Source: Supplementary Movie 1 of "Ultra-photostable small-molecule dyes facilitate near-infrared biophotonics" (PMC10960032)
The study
The authors make a series of small cationic aminofluorene (AF) dyes that absorb and emit in the near-infrared, and test their photophysics and their use in cell and animal imaging.

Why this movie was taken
It is part of the tests of how one dye, AF3, behaves under intense light in cells. Brain capillary endothelial cells were incubated with 1 µM AF3 for 30 min, washed, and imaged repeatedly on an epifluorescence microscope with 808 nm excitation (200 kW cm⁻², 100 ms exposure per frame, 1000 nm long-pass filter). Grey level is AF3 fluorescence (bar, 400 to 14000); there is no other marker. Upper right: the cell image with a frame counter. Left: fluorescence intensity along a yellow dashed line drawn on the image. Lower right: axes of distance along a line (pixels) against repetition (frame number), for the frame-by-frame record. Scale bar 10 µm. The interval between frames is not stated; the printed counter gives frame number, not time. A companion movie shows Cy7-stained cells.

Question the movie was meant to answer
How does the fluorescence of AF3-stained cells behave over repeated exposures to intense 808 nm light?

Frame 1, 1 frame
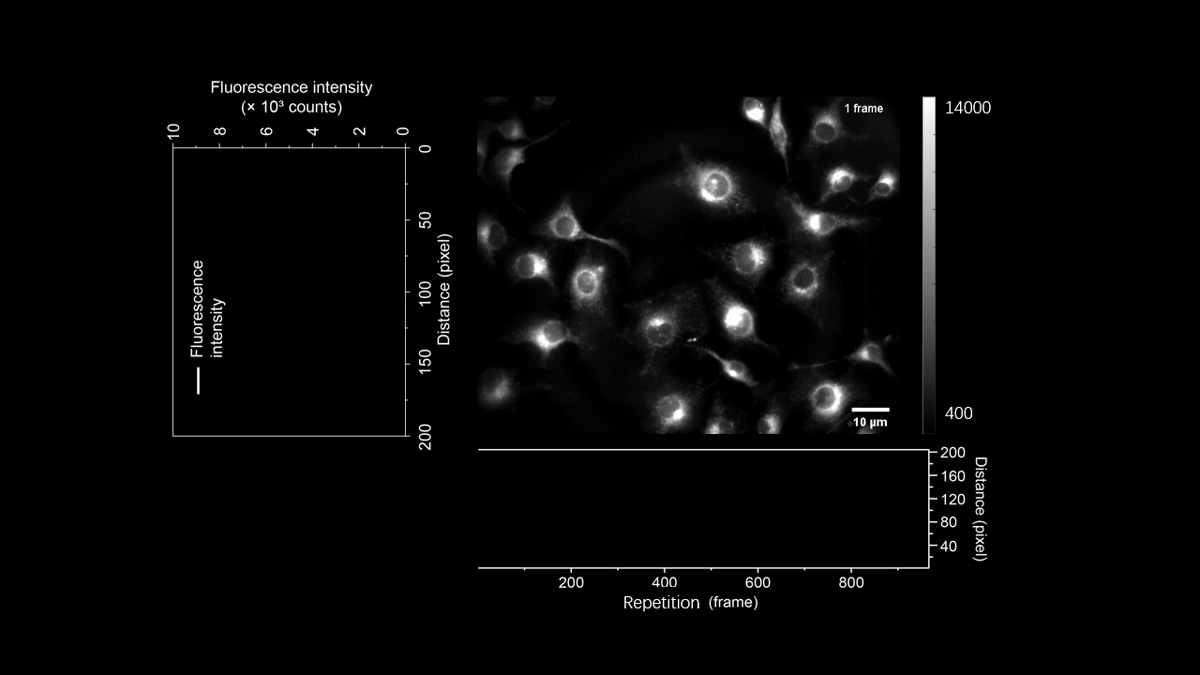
These are brain capillary endothelial cells, which in the vessel wall form the sealed lining of the blood–brain barrier; here they lie sparsely, many spindle-shaped or drawn out into thin processes. They have taken up AF3, a small cationic dye. In other cells, such dyes cross the plasma membrane and are drawn inward by the negative potentials of the plasma membrane and mitochondria, or partition into internal membranes.

AF3 is concentrated in the cytoplasm around the nucleus, often in a dense cap on one side, and thins to a grainy haze toward the cell edge. Nuclei are dimmer but ringed, which suggests dye in the nuclear envelope and adjoining ER. The cap probably holds crowded mitochondria, Golgi or lysosomes, but without a second marker the organelle cannot be named. One or two nuclei contain brighter spots, possibly nucleoli or dye lying above or below the nucleus. Brightness varies between cells, reflecting uptake, cell thickness or both.

The experiment asks whether AF3 survives repeated intense 808 nm excitation. Excited dyes can react, often with oxygen, and lose fluorescence; the reactive oxygen formed can also injure cells. At frame 1 the staining is strong, with no obvious blebbing, and the intensity plots are still empty: this is the baseline.

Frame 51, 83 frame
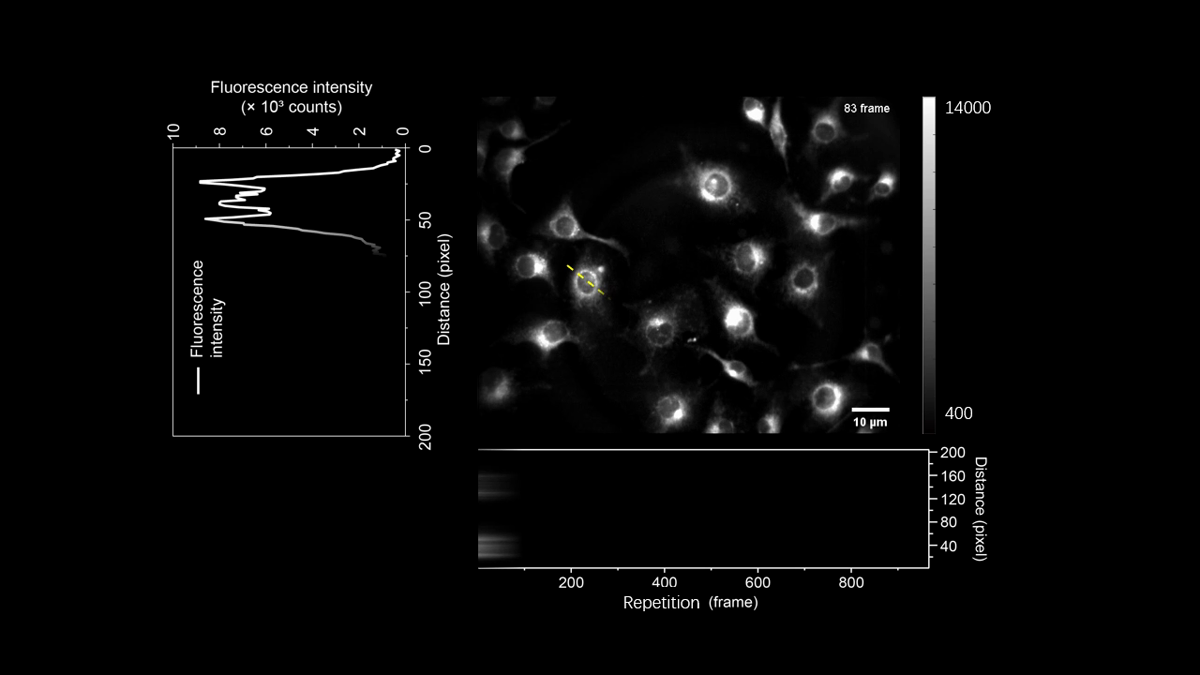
AF3 stays in place inside these cells but has begun to fade slightly: after 83 exposures, about 8 s of summed illumination, most cells are about 5–10% dimmer, while the perinuclear caps and nuclear rims keep their pattern. The frame-by-frame record agrees, with the brighter cell's band down about 6% and the dimmer cell's about 15%; the soft leading edge, like the lengthening intensity curve, is only the plot being drawn. A small part of the dye has therefore probably been destroyed, although a drop in laser output would look similar. AF3 has not visibly moved between compartments, as might happen if membranes or their potentials collapsed.

The line crosses one cell and its nucleus. AF3 peaks near 9,000 counts at the two nuclear margins, supporting a perinuclear membrane pool. The nucleus still reads 6,000–8,000, probably in part from dye above and below it in this widefield image, so nuclear binding remains unproven.

The cells show no clear rounding, blebbing or retraction, giving no visible sign of phototoxicity, though shape alone cannot exclude subtler injury.

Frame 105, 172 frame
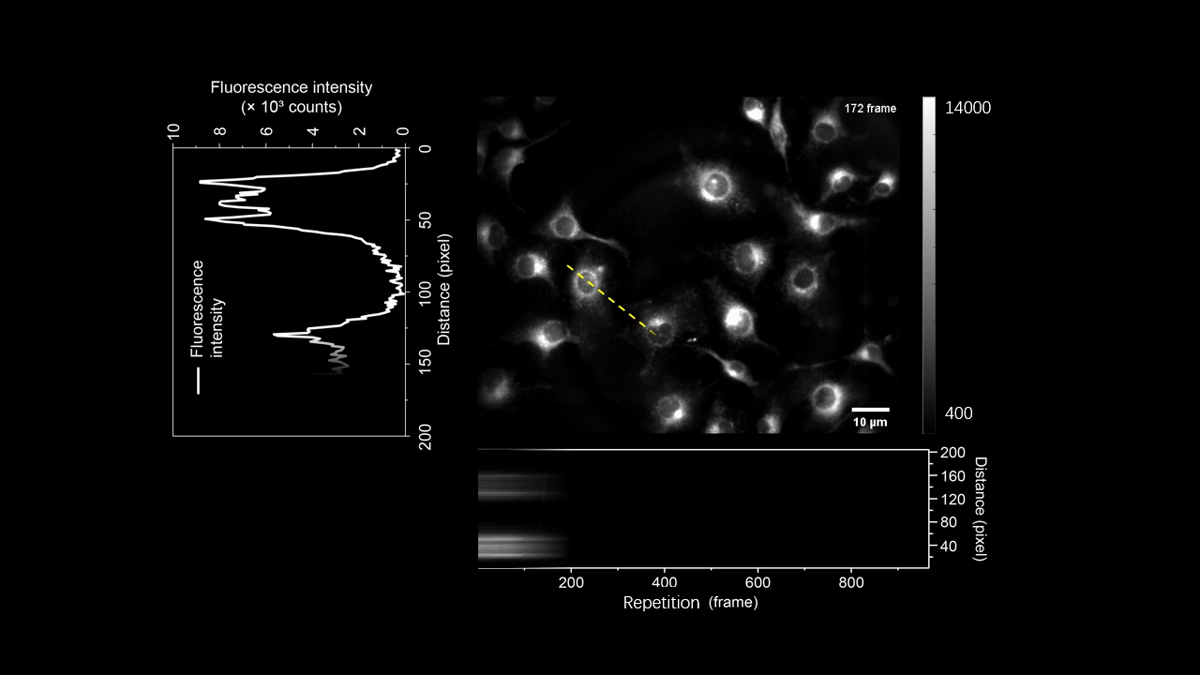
AF3 is still held in the caps, nuclear rims and grainy peripheral haze, but its fluorescence keeps falling slowly: after 172 exposures, about 17 s of summed illumination, most cells are about 10–15% below their starting brightness. In the frame-by-frame record the bands from two cells run straight while dimming, by about 11% in the brighter cell and 17% in the other. Dye is thus probably being lost in place, without cell movement along the line. The intensity curve cannot serve as a second test: it is the profile of the first exposure, gradually drawn (the paper's file description says so).

That profile now reaches a second, dimmer cell, where AF3 peaks near 5,600 counts at the near nuclear margin and falls to about 3,000 over the nucleus. This cell probably took up less dye or is flatter, leaving less stained cytoplasm above and below its nucleus. Between the cells the signal drops almost to zero, so little fluorescent dye lies outside them.

No cell visibly rounds, blebs or retracts.

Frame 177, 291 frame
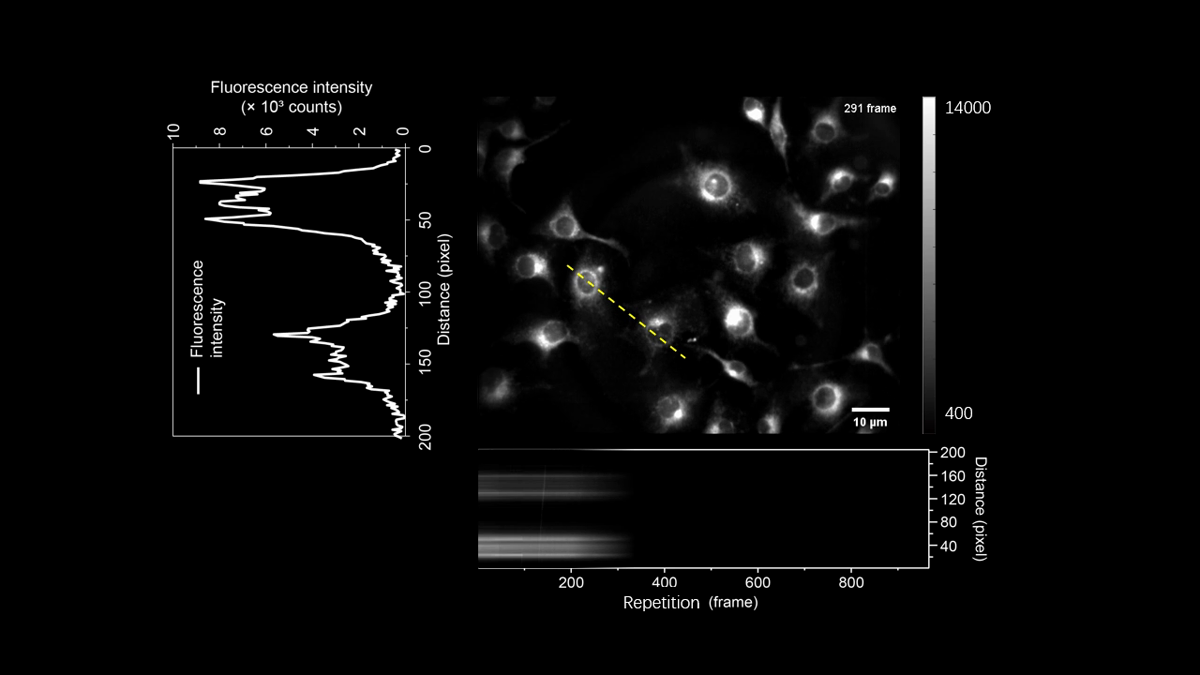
AF3 keeps its distribution in these cells while fading further: after 291 exposures, about 29 s of summed illumination, most cells are about 10–18% dimmer than at the start. Two cells toward the sides of the field have lost about a quarter, which may reflect uneven illumination as well as dye loss. Perinuclear caps and nuclear rims remain distinct, and both cells' bands continue straight in the frame-by-frame record. The stained compartments therefore hold their remaining dye, and any photodestruction is slow and partial.

The completed first-exposure profile, which says nothing about fading, shows AF3 at both nuclear margins of the dimmer cell: about 5,600 counts on the near side and 3,900 on the far side, with a dip between. This strengthens the case for a perinuclear membrane pool; the asymmetry probably reflects organelles crowded on one side.

A faint oblique trace near repetition 140 crosses both cells and the gap between them, some 30 µm in about a dozen exposures. Since it ignores cell boundaries, it is probably a particle drifting in the medium rather than organelle transport.

The cells keep their outlines and fine processes, with no visible retraction or blebbing.

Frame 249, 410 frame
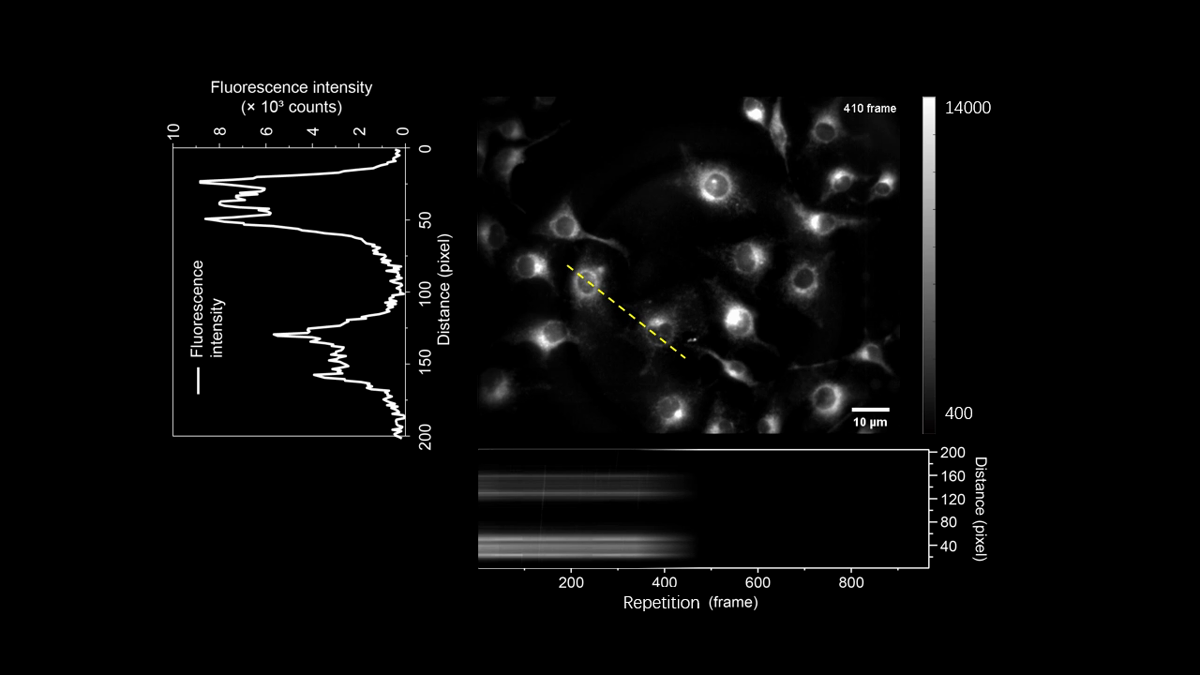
AF3 is fading more slowly now. At 410 frames, about 41 s of summed illumination, most cells are about 12–20% dimmer than at the start, but only two or three percentage points have gone since frame 291. Both cells' bands keep their spacing, and the caps and nuclear rims match the earlier pattern. Much of the remaining AF3 is therefore probably resistant to photodestruction. The slowing could mean that a vulnerable fraction has largely been used up, or that the laser has settled. Replenishment is an unlikely explanation: the cells were washed, the gaps between them are nearly dark, and widefield light reaches the whole cell depth, leaving little unexposed dye to exchange in.

Retention fits either maintained membrane potentials or stable binding to internal membranes, which this movie cannot separate. The straight bands and unchanged outlines show that no gross injury has followed, but with no clear organelle movement visible either, they do not prove that the cells remain physiologically active.

Very faint new streaks after repetition 280 resemble the earlier one, supporting drifting particles rather than transport inside cells.

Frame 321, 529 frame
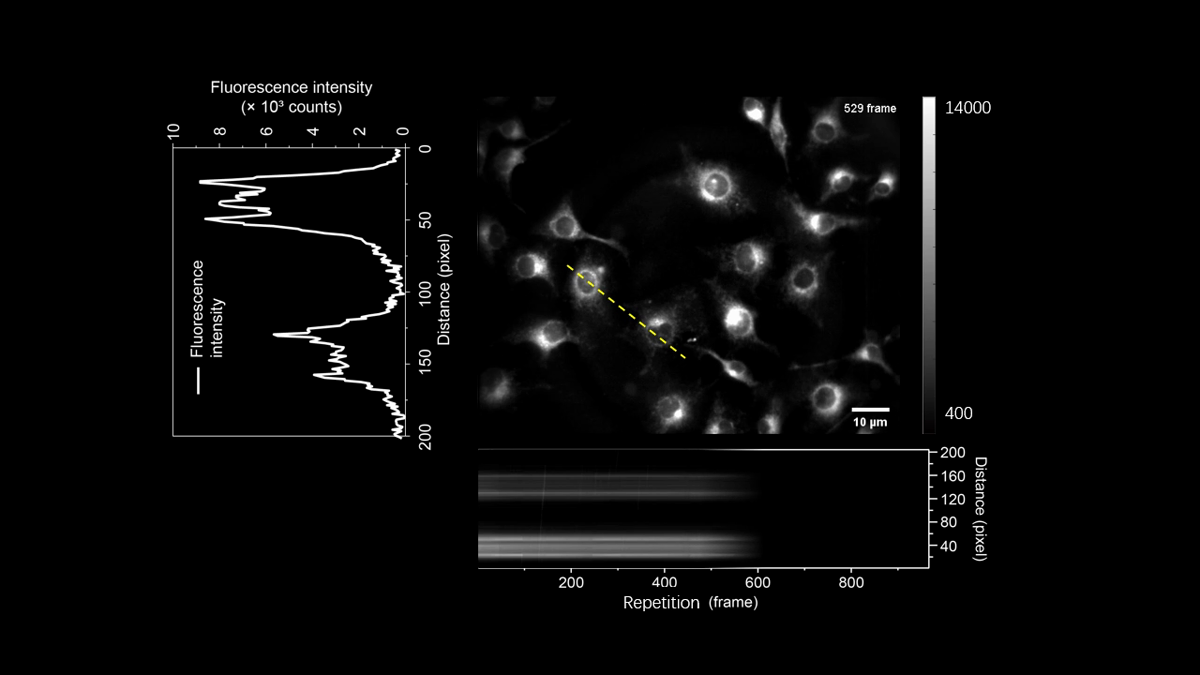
AF3 is holding steady in the same compartments: after 529 exposures, about 53 s of summed illumination, most cells are no dimmer than at frame 410, still some 10–20% below the start. Caps, nuclear rims and the grainy periphery match the earlier pattern. Total loss differs between cells, reaching about 30% in one lower-edge cell, but does not follow how brightly each was stained. Stability therefore does not seem to depend on how densely the dye is packed; uneven illumination may explain part of the difference.

The fine stripes within each band stay straight, and the grain of the peripheral cytoplasm keeps almost exactly its frame 1 pattern, so most stained structures have shifted by no more than a few tenths of a micrometre. In other live cells, mitochondria and vesicles often move further within a minute. Here they may be crowded, blurred by widefield imaging, or immobile because the cells are stressed or fixed. The paper's own files speak both of live-cell imaging and of a fixed cell environment, so arrested cells are a serious possibility.

A faint, out-of-focus disc lies in a gap between cells, like others seen earlier, consistent with particles drifting in the medium.

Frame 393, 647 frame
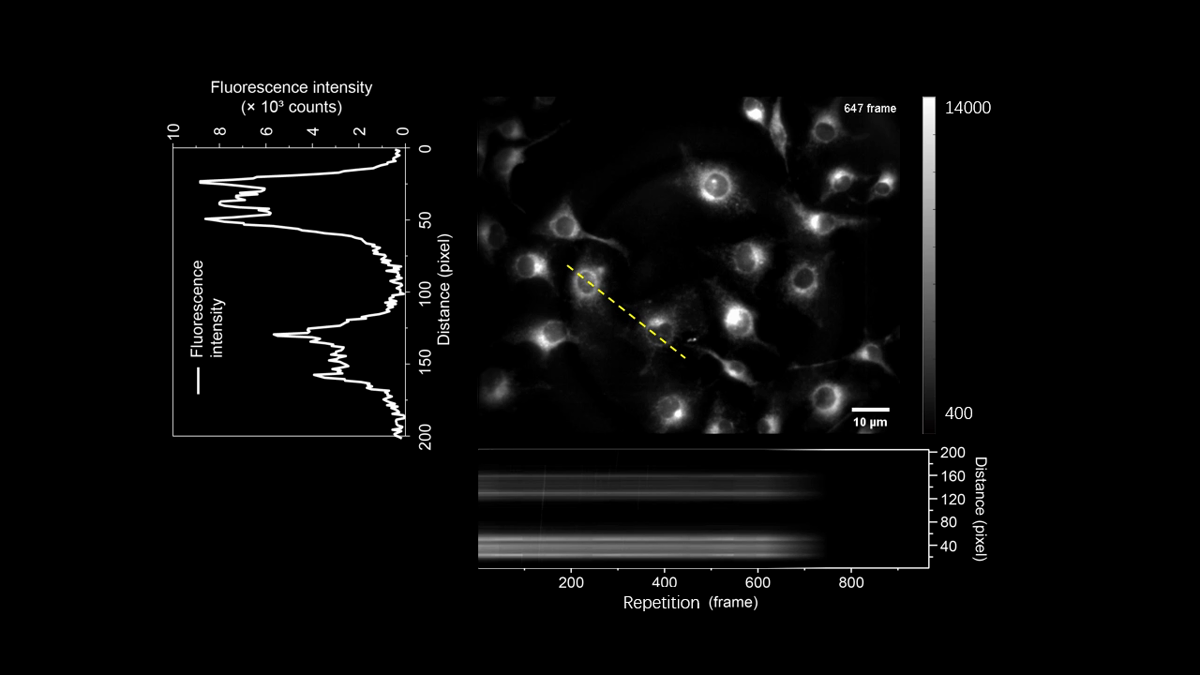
AF3 shows no further fading and stays in the same compartments after 647 exposures, about 65 s of summed illumination. Most cells remain about 10–20% below the start, essentially where they stood at frame 410. Perinuclear caps, nuclear rims and fine processes keep their pattern, and the bands of both cells on the line run straight, varying by only a few percent.

The added exposures matter because photodamage can be delayed: in other stained cells, antioxidants may absorb reactive oxygen at first, with dye loss or membrane injury following once they run low. Here the order is the reverse, with an early modest loss and then stability, and no late break appears. The remaining AF3 is therefore probably generating little damaging oxygen, or reacting with it slowly, though no oxygen sensor or viability marker tests this.

The soft edge of the record lies ahead of the printed counter, so a finished plot is probably being uncovered; it still documents the course of fluorescence, but its edge does not mark the exact current exposure.

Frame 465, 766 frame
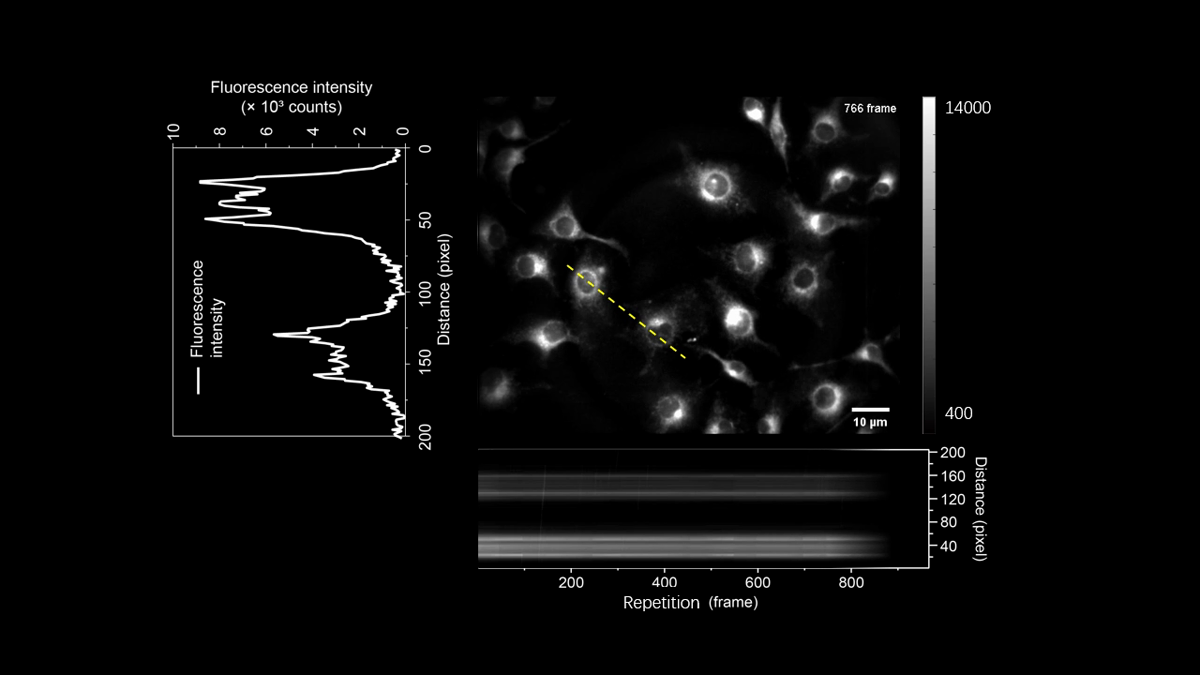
AF3 still shows no further loss or redistribution after 766 exposures, about 77 s of summed illumination. The caps, nuclear rims and fine processes keep their pattern, and most cells read about 10–20% below the start, perhaps a point or two brighter than at frame 647. A single exponential does not describe this: at the average rate of the first 410 exposures, the loss would by now be near 30%. AF3 may therefore include a minor photolabile pool and a larger stable one; a settling laser or small focus changes could also contribute.

The cells also keep their shape. Cells in general contain few natural pigments that absorb strongly near 808 nm, and water absorbs it weakly, so AF3 itself is probably the main route by which this light could harm them. The absence of blebbing or retraction therefore fits weak photosensitisation, although cells already stressed or fixed might look the same.

A small bright body off the tip of a spindle cell's process stays put, unlike the drifting particles, so it is probably adherent debris or a cell fragment.

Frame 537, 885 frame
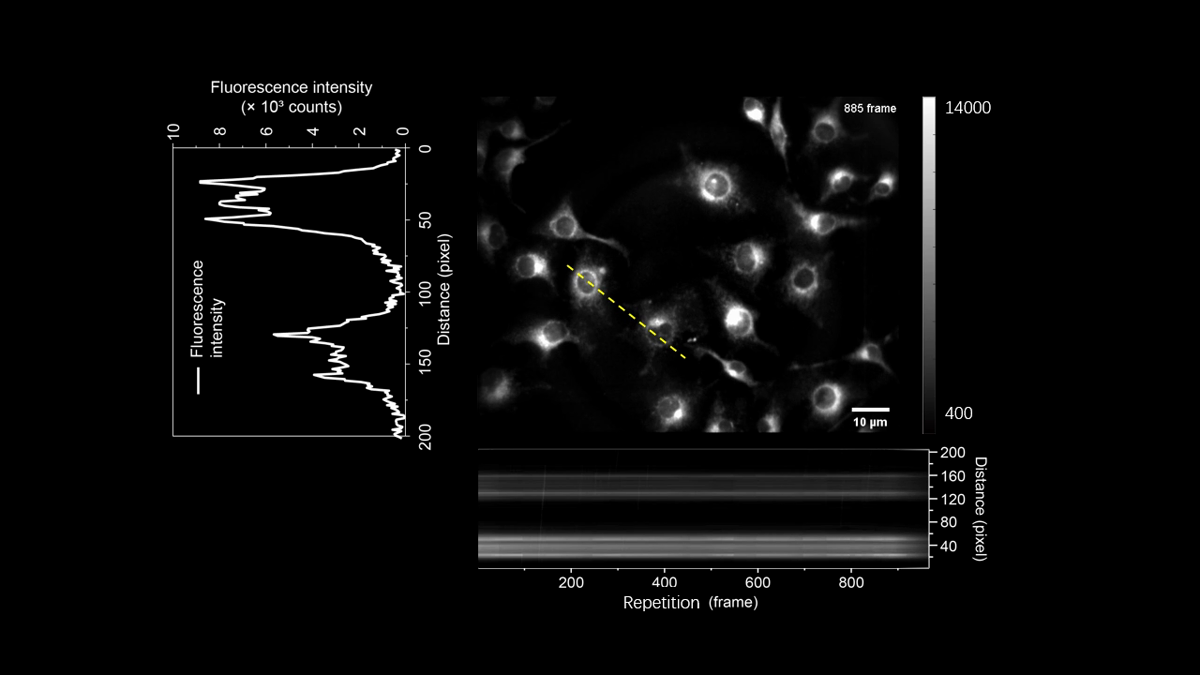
AF3 still fluoresces from the same perinuclear caps, nuclear rims and fine processes after 885 exposures, about 89 s of summed illumination. Most cells now read about 8–17% below the start, a few percentage points brighter than at frame 766. Cells cannot regain washed-out dye, and nuclear rims have sharpened across the field, so better focus or slightly stronger light is the probable cause. This also explains why a nuclear-margin stripe of the brighter cell looks stronger late in the record. The specimen has meanwhile drifted by about 0.4 µm against the image border while the cells stay aligned, so the images have probably been registered.

A round stained body beside that cell's nucleus has shifted by about 0.6 µm since frame 1, little enough for passive displacement or a change of focus rather than directed transport.

Heat is a second possible source of injury, besides reactive oxygen. Near-infrared dyes generally release much of their absorbed energy as heat, here inside the stained compartments. The cells neither shrink nor bleb, and the dye does not spread, so any warming has probably dissipated into the surrounding water without disrupting membranes, though no temperature or viability probe confirms this.

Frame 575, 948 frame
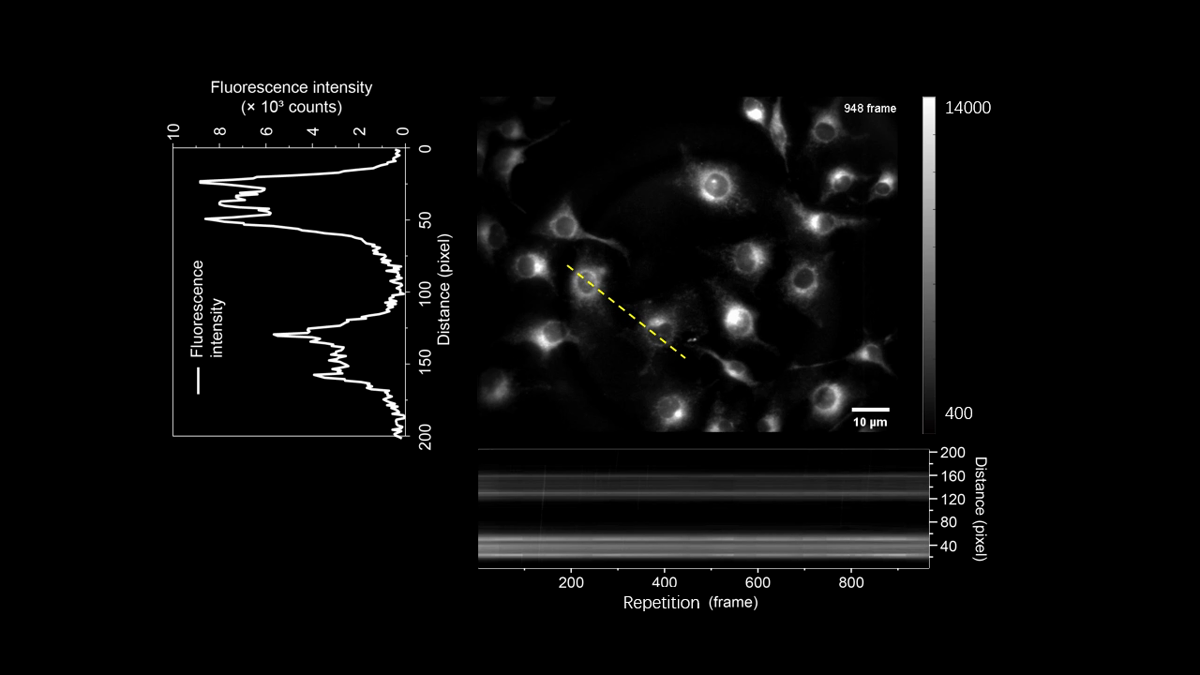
AF3 reaches the end of the record still fluorescent and held in the same compartments. After 948 exposures, about 95 s of summed illumination, the perinuclear caps and peripheral haze persist, and most cells are about 10–20% dimmer than at the start. They lose a few percentage points over the last 30 or so exposures, and the completed record ends with a similar small dip.

This dip is unlikely to be a burst of bleaching. The nuclear rims, and the round body beside the brighter cell's nucleus, soften across the field over the same exposures, and that cell's nuclear-margin stripe weakens abruptly in the record near repetition 920. Defocus is therefore the probable cause, rather than dye leaving the nuclear envelope. Similar steps in sharpness occur together in the cell image and the record earlier, so small focus changes accompany the whole series.

The cells end without visible rounding, blebbing or retraction. Gross photodamage is therefore not evident, but whether they remain viable, or are injured later, is untested here.

